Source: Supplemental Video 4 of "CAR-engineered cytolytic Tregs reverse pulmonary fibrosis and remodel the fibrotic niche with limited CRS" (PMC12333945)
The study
The authors make mouse cytotoxic effector regulatory T cells (cTregs), with or without a chimeric antigen receptor (CAR) against the fibroblast surface protein FAP1, and test how they act on activated lung fibroblasts in culture and in a mouse model of lung fibrosis.

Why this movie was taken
It belongs to a set of four co-culture movies. By its number, this one uses cTregs without the CAR; the other three use CAR-cTregs. Green: primary mouse lung fibroblasts expressing GFP, activated with TGF-β1 (aFibs). Red: cTregs labelled with the dye DiD. The plating ratio given is 1 fibroblast to 5 Tregs. High-content imaging system, 63× lens, single panel, scale bar 50 µm. Filming is stated to last 6 h; no clock is printed and the frame interval is not given. White areas are not explained. The first and last frames look very different, so it is unsure whether a single field is shown throughout.

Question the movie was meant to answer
What happens to the number, shape and brightness of the green fibroblasts, and to their contacts with the red cells, during co-culture?

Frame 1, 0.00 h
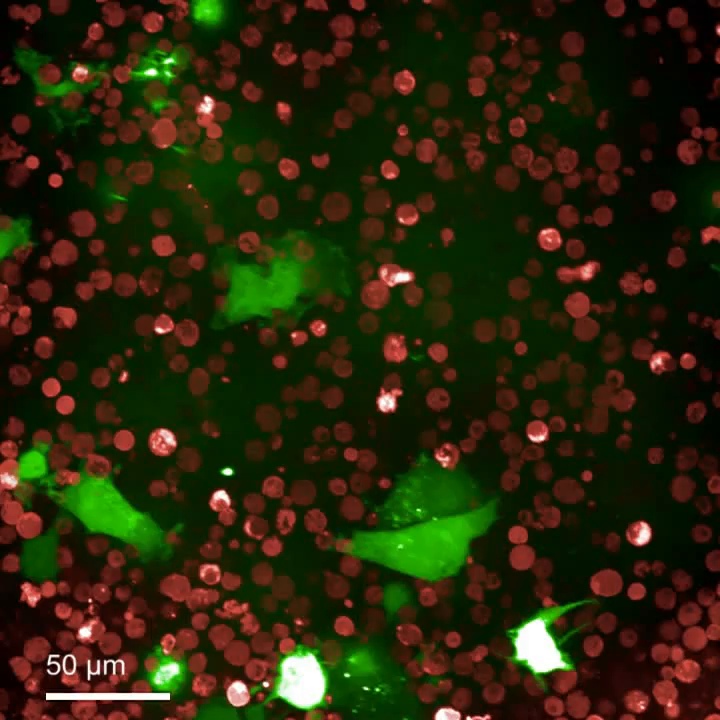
Two cell types share this dish. Activated lung fibroblasts, driven by TGF-β1 toward the contractile, matrix-producing state behind scarring, fill their cytoplasm with GFP. cTregs carry DiD in their membranes. A cytotoxic T cell normally crawls over a target, forms a tight synapse and releases perforin and granzymes; the target then rounds up, blebs and, if its membrane ruptures, loses cytosolic GFP. If these cTregs lack the CAR, as the movie's number suggests, they have no engineered grip on FAP1, so the movie probes what their effector programme and ordinary receptors do alone.

At the start, several fibroblasts are healthy-looking: broad, flat and anchored, with smooth GFP and thin ruffled margins. Others are already compact and saturated with GFP, one still held by spiky processes that look like retraction fibres. They may be contracting, poorly spread or stressed, and because they are present at the outset, cTreg attack cannot be assumed. Cell thickness and expression level probably both contribute to GFP differences.

The cTregs locally far outnumber the fibroblasts, beyond five to one. Most are round and unpolarised, as in freshly settled cells; a few irregular, intensely DiD-loaded ones may be dying. Some touch fibroblast edges, but none cluster convincingly around a target.

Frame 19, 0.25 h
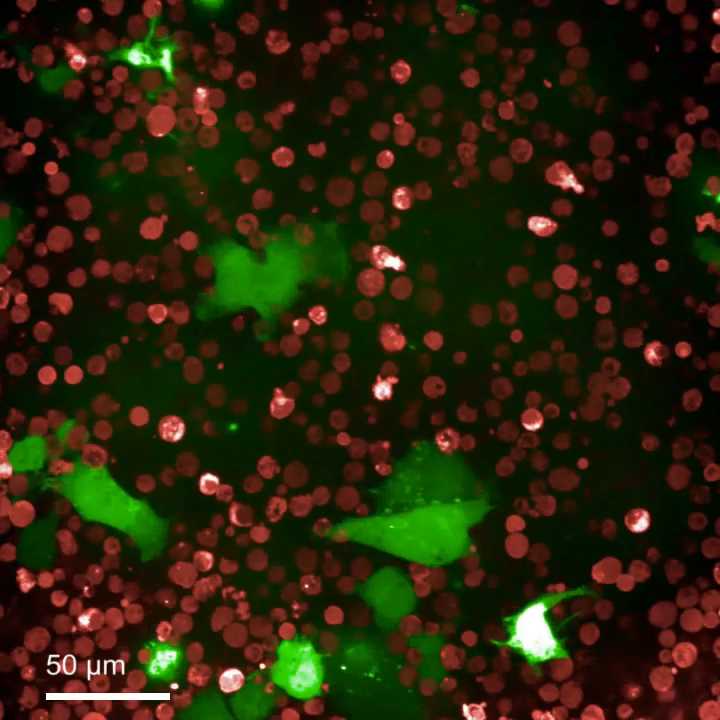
The fibroblasts are remodelling their adhesions and edges, mostly toward spreading rather than collapse. The central cell has a broader, lobed body, and the elongated cell has replaced the ragged processes at one end with a smooth, broad margin, as actin-driven lamella growth would do. Beneath the overlapping pair, a faint patch has become a distinct rounded cell, probably settling or spreading, though a focus change could also reveal it.

The compact lower fibroblast has lost its saturation and now shows internal structure. Flattening, refocusing or partial GFP leakage could explain this; its spiky neighbour stays saturated, which argues against a general drop in exposure. At upper left, a ragged fibroblast has largely gone, leaving a small patch, while the bright cell beside it has drawn into a compact, branched form. Retraction or detachment is likely there, but no cTreg is seen causing it.

Most cTregs keep their neighbours and round shape; a few elongated cells hint at crawling. Everything changed in one step, so the pace is unresolved.

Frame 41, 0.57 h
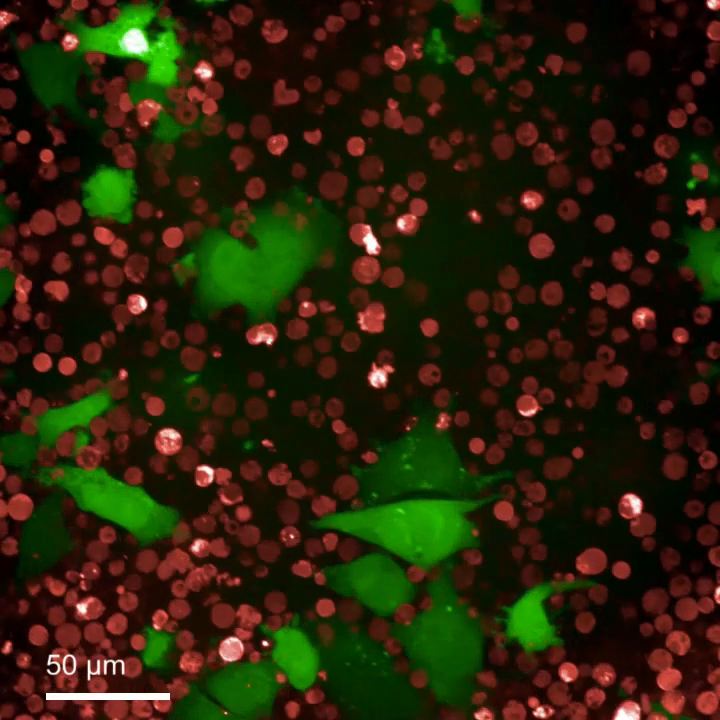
The fibroblasts are mainly attaching and spreading, so the cTregs have not stopped them building adhesions. Below the overlapping pair, the rounded cell now has tapered ends and a dim, broad neighbour has flattened out beside it. At the left edge, a small patch has extended into a spindle. A compact fibroblast with knobby margins has also appeared at upper left, probably settling into focus.

The spiky fibroblast lost its saturation early but kept its tail and outline, so my earlier argument from its brightness no longer holds. Thinning or focus fits better than lysis, though partial leakage remains possible. The upper-left group has re-expanded, which weakens my suggestion of detachment; one round, saturated body there could be a rounding cell.

An irregular, DiD-bright cTreg, probably the same cell throughout, crawls to the central fibroblast's lower margin. That fibroblast stays broad and GFP-filled: contact, but no visible killing. The changes come in jumps between identical images, so their true speed is hidden.

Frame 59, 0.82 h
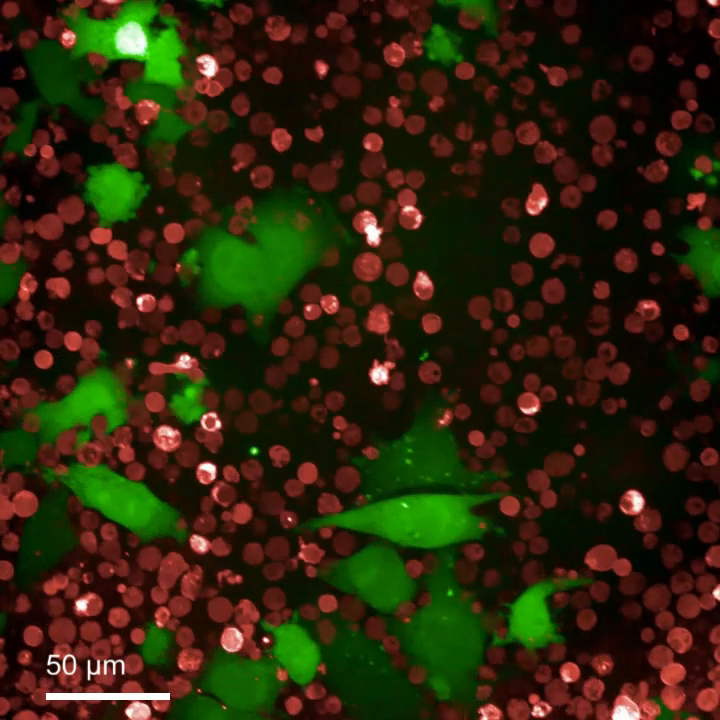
The fibroblasts are still mainly gaining area, and cTreg contact looks brief rather than lethal. At the left edge, the spindle cell has widened into a broad sheet, as expected when actin pushes out a lamella and new adhesions hold it. The upper fibroblast of the knobby type near the top has also enlarged, while the lower cell of the overlapping pair has narrowed into a tapered spindle. It keeps its GFP, so this is probably contraction or repolarisation, not lysis.

Right of the left-edge cell, a small GFP sliver has been replaced by a ragged, lobed fibroblast. It could be settling and blebbing as it spreads, or be a damaged cell coming into focus. An elongated, DiD-bright cTreg now touches it, with a tail suggesting migration, but contact and appearance arrive in the same jump, so cause cannot be assigned.

The irregular cTreg has left the central fibroblast's lower margin, and that fibroblast remains broad and GFP-filled: no sign of a lasting, killing synapse there.

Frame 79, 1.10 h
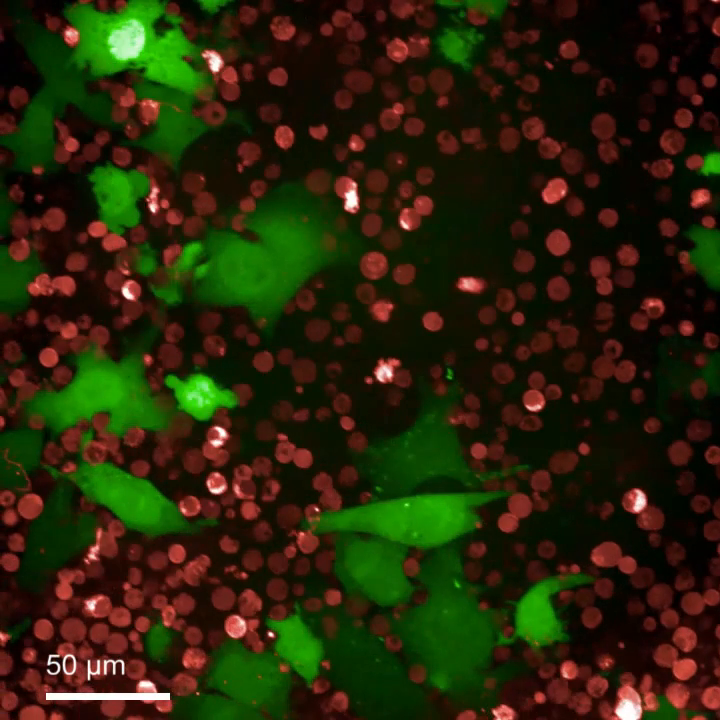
The fibroblasts still hold their GFP and most keep spreading, but one now looks stressed. The ragged cell beside the left-edge fibroblast has gathered into a thick, near-saturated body with rounded knobs. The elongated cTreg left its margin at the first jump, and the body gained signal at the next. Rounding and blebbing under cortical contraction would fit, as in early apoptosis, but so would a cell settling into focus. Its retained GFP argues against membrane rupture so far, and the brief contact does not establish killing.

Its left-edge neighbour sends out further lamellae, and the upper-left group broadens. The knobby fibroblast there has become notched into lobes, with a DiD-bright, irregular cTreg beside it. Against the central cell's left side, GFP-filled lobes now wrap around cTregs; they may belong to a newly settling fibroblast. The central cell itself stays broad.

The spindle cell's left tip has shortened where cTregs touch it, probably ordinary tail retraction, since its body is unchanged.

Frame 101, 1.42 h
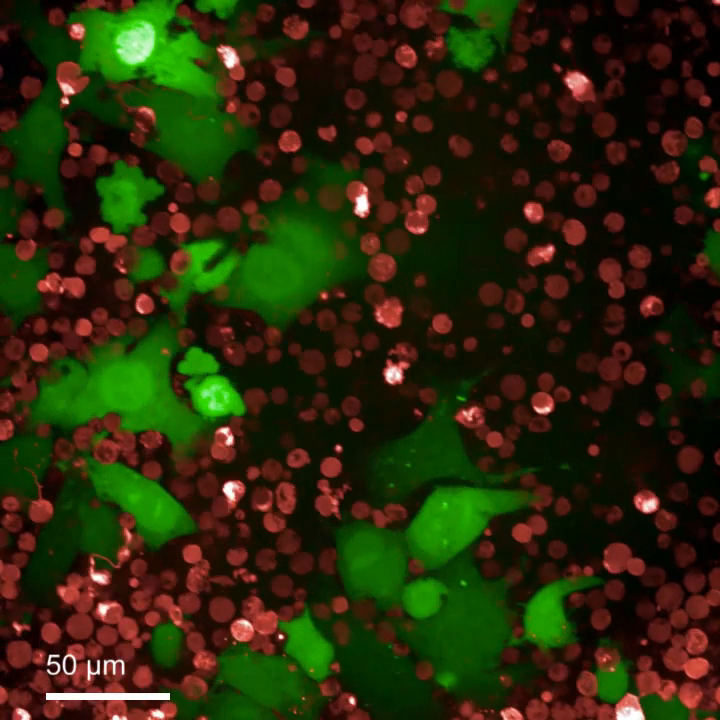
The fibroblasts are showing contractility more than death. The spindle cell has pulled in its whole left tail at the first jump, and its body has thickened into a polygon while the opposite process stays anchored. This supports tail retraction: actomyosin tension probably overcame the rear adhesions. Its retained GFP shows no sign of lysis, although cTregs touched that tip beforehand, so a push from them can't be excluded.

The stressed cell beside the left-edge fibroblast keeps blebbing. A knob rises from its upper side, lengthens into a beaded chain, then becomes a broad, lobed cluster beside a smoother, compact body. Cortical pressure is probably driving cytoplasm into these blebs, in early apoptosis or stalled spreading; still-bright GFP argues against major membrane rupture. cTregs lie close by, but none is clearly locked on.

Below the spindle cell, a small GFP body grows into a smooth round one, either a large bleb or a settling cell. Elsewhere, the left-edge and upper-left fibroblasts keep spreading, and the lobes beside the central cell broaden around a cTreg-sized gap.

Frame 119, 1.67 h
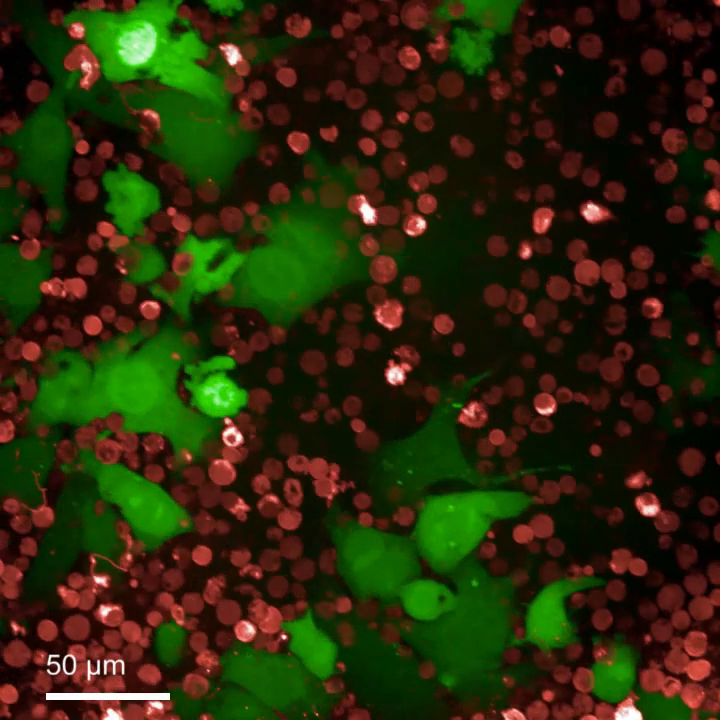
The fibroblasts are still reshaping rather than lysing. The stressed cell beside the left-edge fibroblast has reorganised its blebs: the separate-looking lobed cluster is now a curved, finger-like fold over a knobbly, still-saturated body. Blebs that reshape instead of bursting imply an active cortex and a largely intact membrane, though early apoptosis remains possible. DiD-bright material from a cTreg lies close to its lower edge, without a clear synapse.

Below the spindle cell, the round GFP body has become lemon-shaped, with a dark, vacuole-like hole. This favours a small settling cell over my alternative of a detached bleb. The spindle cell's remaining process is blunter, while its left neighbour has drawn out a tapered corner.

In the gap between fibroblasts, a few DiD-bright cTregs are elongated and displaced. One may have crawled about 50 µm, but the single jump leaves its identity uncertain. Most round cTregs stay put, so active searching seems limited to a minority.

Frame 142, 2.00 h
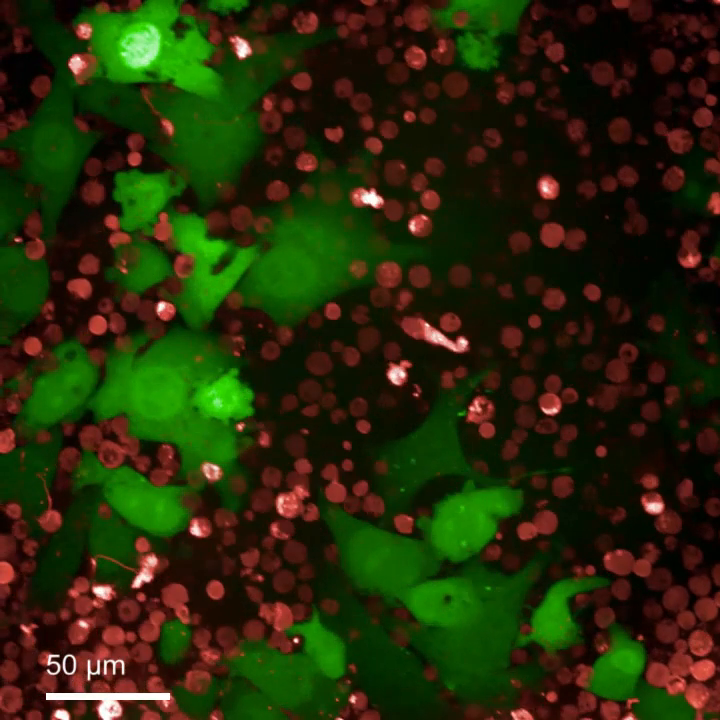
A minority of cTregs is patrolling quickly while the fibroblasts go on reshaping without lysis. What is probably a single DiD-bright cTreg crosses the open gap toward the fibroblasts, covering about 40 µm per jump. Its broad, dim front and bright, knobbed rear fit a lamellipodium and uropod. Near the upper-left group, another cTreg rounds, stretches along a fibroblast and then appears to move off, leaving that fibroblast intact.

The stressed cell has lost its finger-like fold and is now a compact body crusted with small blebs, still GFP-bright. Blebbing continues without visible rupture, and no cTreg is clearly locked on. Beside it, a gap has opened within what I called the left-edge fibroblast, leaving a smaller oval cell, so that sheet was probably two touching cells.

The lemon-shaped cell has flattened with its vacuole intact, supporting settling. The triangular fibroblast's thin processes have faded; a granular cTreg stays beside one, but retraction or focus could explain this, and the body persists.

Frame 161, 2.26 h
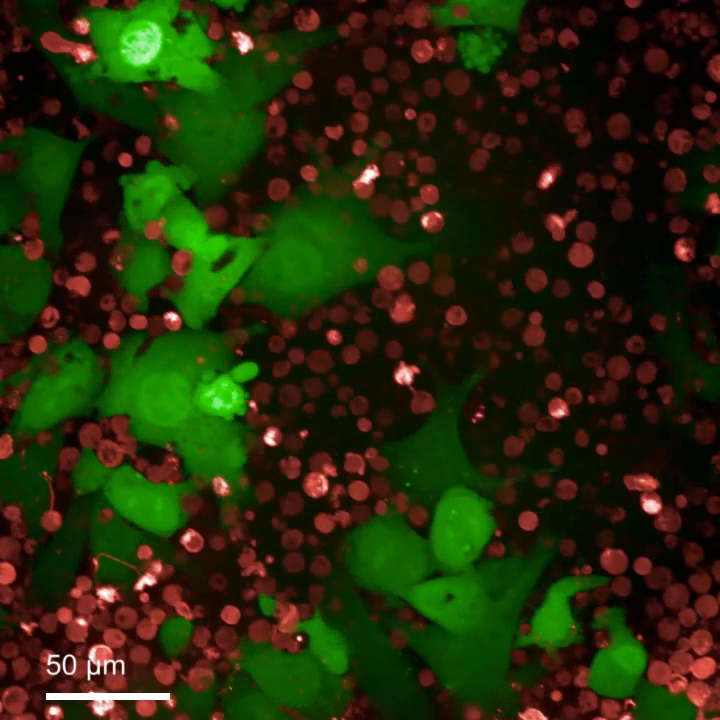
Two neighbouring fibroblasts are letting go of their remaining processes, and contractility now looks stronger than spreading there. In one jump the spindle cell pulls in its last process and rounds up under a crown of small blebs; at the next it is a smooth oval. Its left neighbour loses its tapered corner and rounds too. Loss of adhesion under cortical tension fits, and the clearing of the crown with GFP retained argues against lysis. cTregs lay beside the lost corner, but none is clearly locked on.

The stressed cell pushes out a stalked bleb that enlarges into a smooth finger, so its cortex is still pressurised. At the top edge, a small GFP body keeps the beaded outline it has had since before 1 h, with area and brightness nearly steady: persistent blebbing or poor spreading fits better than a new fragmentation. A cTreg sits close beside it without visible effect.

A slender cTreg, perhaps the earlier patroller, lies along the triangular fibroblast's upper process, then is gone. That process stays visible, so its earlier fading was probably not lasting damage. The granular cTreg nearby is replaced by DiD specks, from either death or departure.

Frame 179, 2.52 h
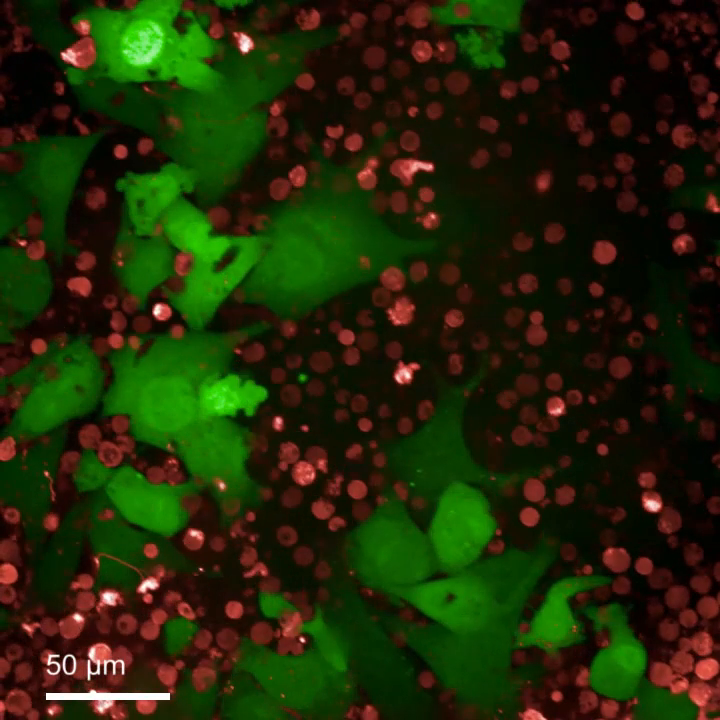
The stressed fibroblast beside the broad left-hand cell is still blebbing, apparently without losing its contents. In the interval's one visible jump, its smooth finger gives way to a lobed cluster bulging away from its broad neighbour, while its bright area stays near 355 µm² and its GFP falls only about 4%, no more than in other cells at this slightly shifted focus. A small GFP-filled droplet appears a short distance beyond it. It could be a pinched-off bleb, but a similar droplet was already drifting nearby in the first 0.8 h, from before this fibroblast came into view, so free debris is as likely. No cTreg is clearly locked onto the cell.

The two recently rounded fibroblasts are regaining corners, the left one with a tapered tip, so they are probably rebuilding adhesions; this weakens my reading that contractility was winning there. At the top edge, the beaded body only reshuffles its lobes and keeps most of its area, as continued blebbing would do.

The elongated cTreg by the upper-left group shortens and now lies against a fibroblast's margin, perhaps engaging it, though that fibroblast is unchanged.

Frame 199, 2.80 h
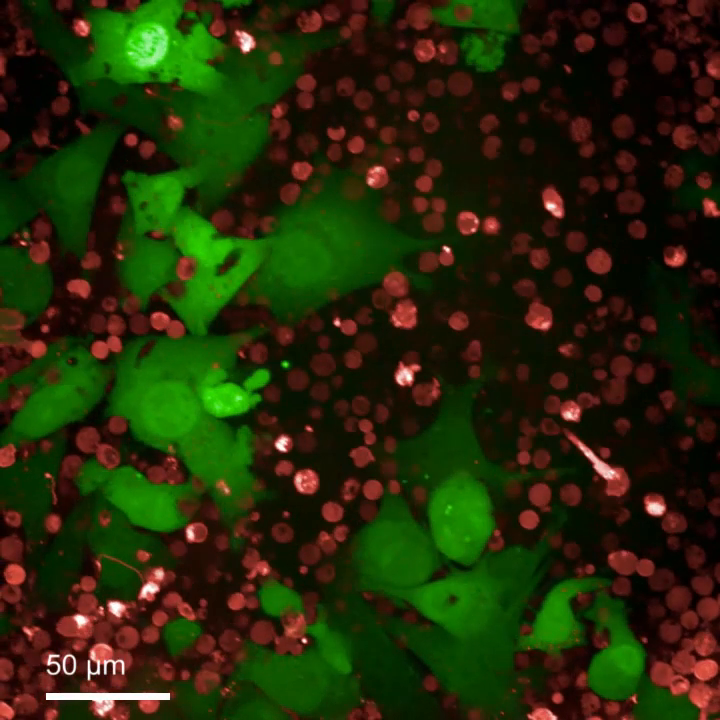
At the left edge, a dim fibroblast takes on the cTregs' dye across its visible outline. Over the two visible jumps its DiD signal rises about fivefold, brightest along its rim, while its GFP stays level. Dye must have come from the cTregs, by membrane transfer at contact, adherent debris or staining of a damaged surface; the related dye DiI is known to pass between cells and to label dead ones [PMC10353338]. Retained GFP argues against rupture so far, and because the field edge cuts the cell, an already stained part spreading into view is also possible. No attack is seen.

The stressed fibroblast beside the broad left-hand cell keeps blebbing. At the first jump its lobed cluster collapses into a compact body with a branched stalk; at the second, club-shaped lobes replace the stalk. It stays GFP-bright with nearly constant total area, and no cTreg is clearly locked on.

The right-hand cell of the rounded pair has become oval again, so only its left neighbour keeps its tapered tip. A cTreg stretches about 30 µm, suggesting fast crawling past the triangular fibroblast. Another leaves the upper-left fibroblast's margin; that target stays intact, arguing against a lasting synapse.

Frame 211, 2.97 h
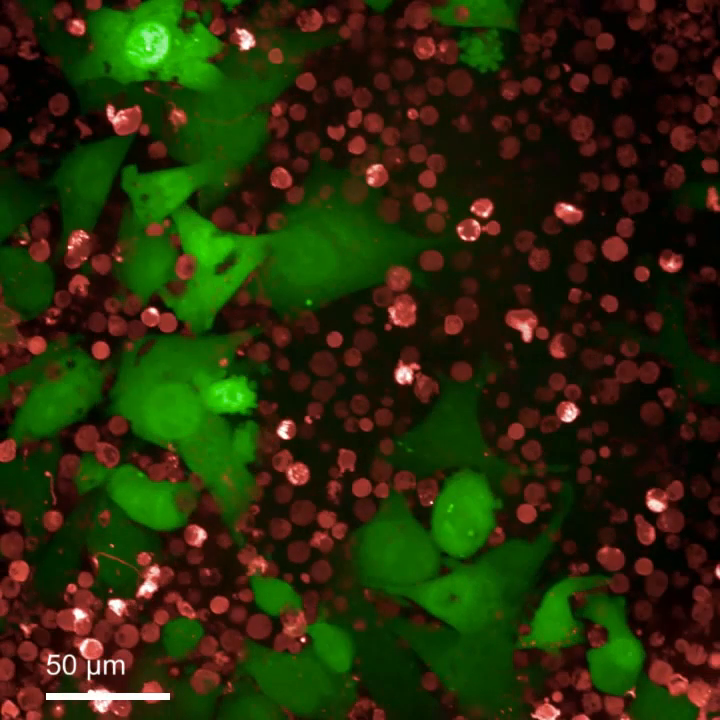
The stressed fibroblast is still blebbing, but its protrusions are being drawn back in rather than bursting. Its club-shaped lobes merge into a blocky body at the first jump, and by the second it is compact and crusted with small blebs. Contractile cortex rebuilding beneath each bleb would do this. The GFP remains bright, so the membrane is probably largely intact, and no cTreg is clearly locked on. A similar GFP droplet now lies about 25 µm away, by the central fibroblast. If it is the same one, it is drifting free, as a droplet did in the first hour, so it need not have come from this cell.

The left-edge fibroblast keeps both its new DiD coat and its GFP, so the staining is lasting and not a cTreg passing over. The beaded body at the top shifts its knobs but keeps its size and GFP. The right-hand rounded fibroblast stays oval, with small blebs on one side, while the vacuole-containing cell extends a process.

The stretched cTreg is gone after the first jump, consistent with fast transit. Another changes shape almost in place, and irregular, DiD-bright cTregs appear beside the upper-left fibroblasts, which stay intact.

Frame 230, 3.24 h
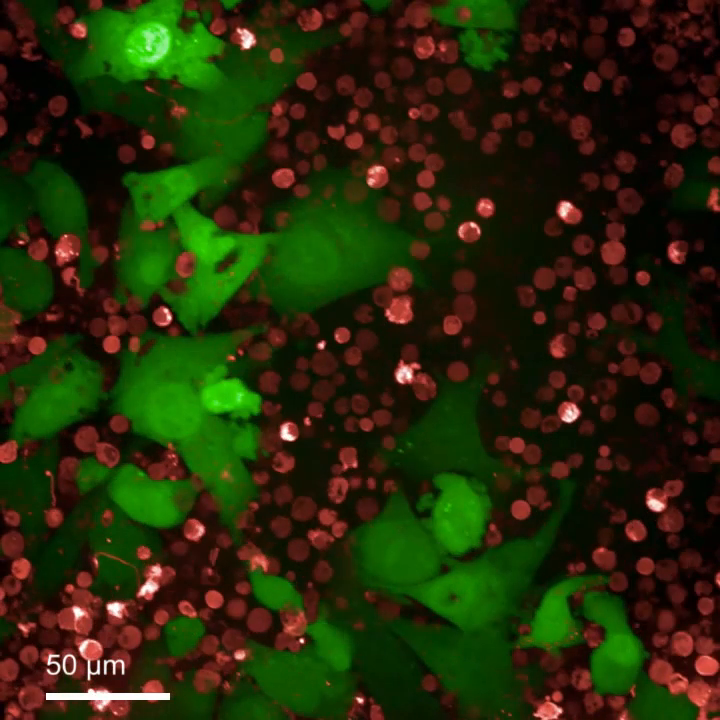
Contractility dominates again in two fibroblasts, with GFP kept in both. Left of the upper-left group, a wedge-shaped fibroblast pulls in its pointed upper corner, becoming a smooth arc with a thin lower tail. Rear release under actomyosin tension would do this. A DiD-bright cTreg lay at that corner and is gone after the same jump, so a role for contact can be neither shown nor excluded.

The right-hand rounded fibroblast, smooth and oval before, breaks into ragged blebs along its upper left side and loses about a sixth of its projected area. This is its second bout, which makes apoptosis or sustained stress more plausible than simple re-adhesion, but no cTreg is clearly locked on. The long-blebbing cell trades its crust of small blebs for broad lobes and stays GFP-bright.

The beaded body at the top holds its area and GFP, so it is neither breaking up nor leaking. The GFP droplet is no longer seen, as free-floating material would behave. In the gap, an irregular cTreg has left and another has rounded up, while the central fibroblast remains broad.

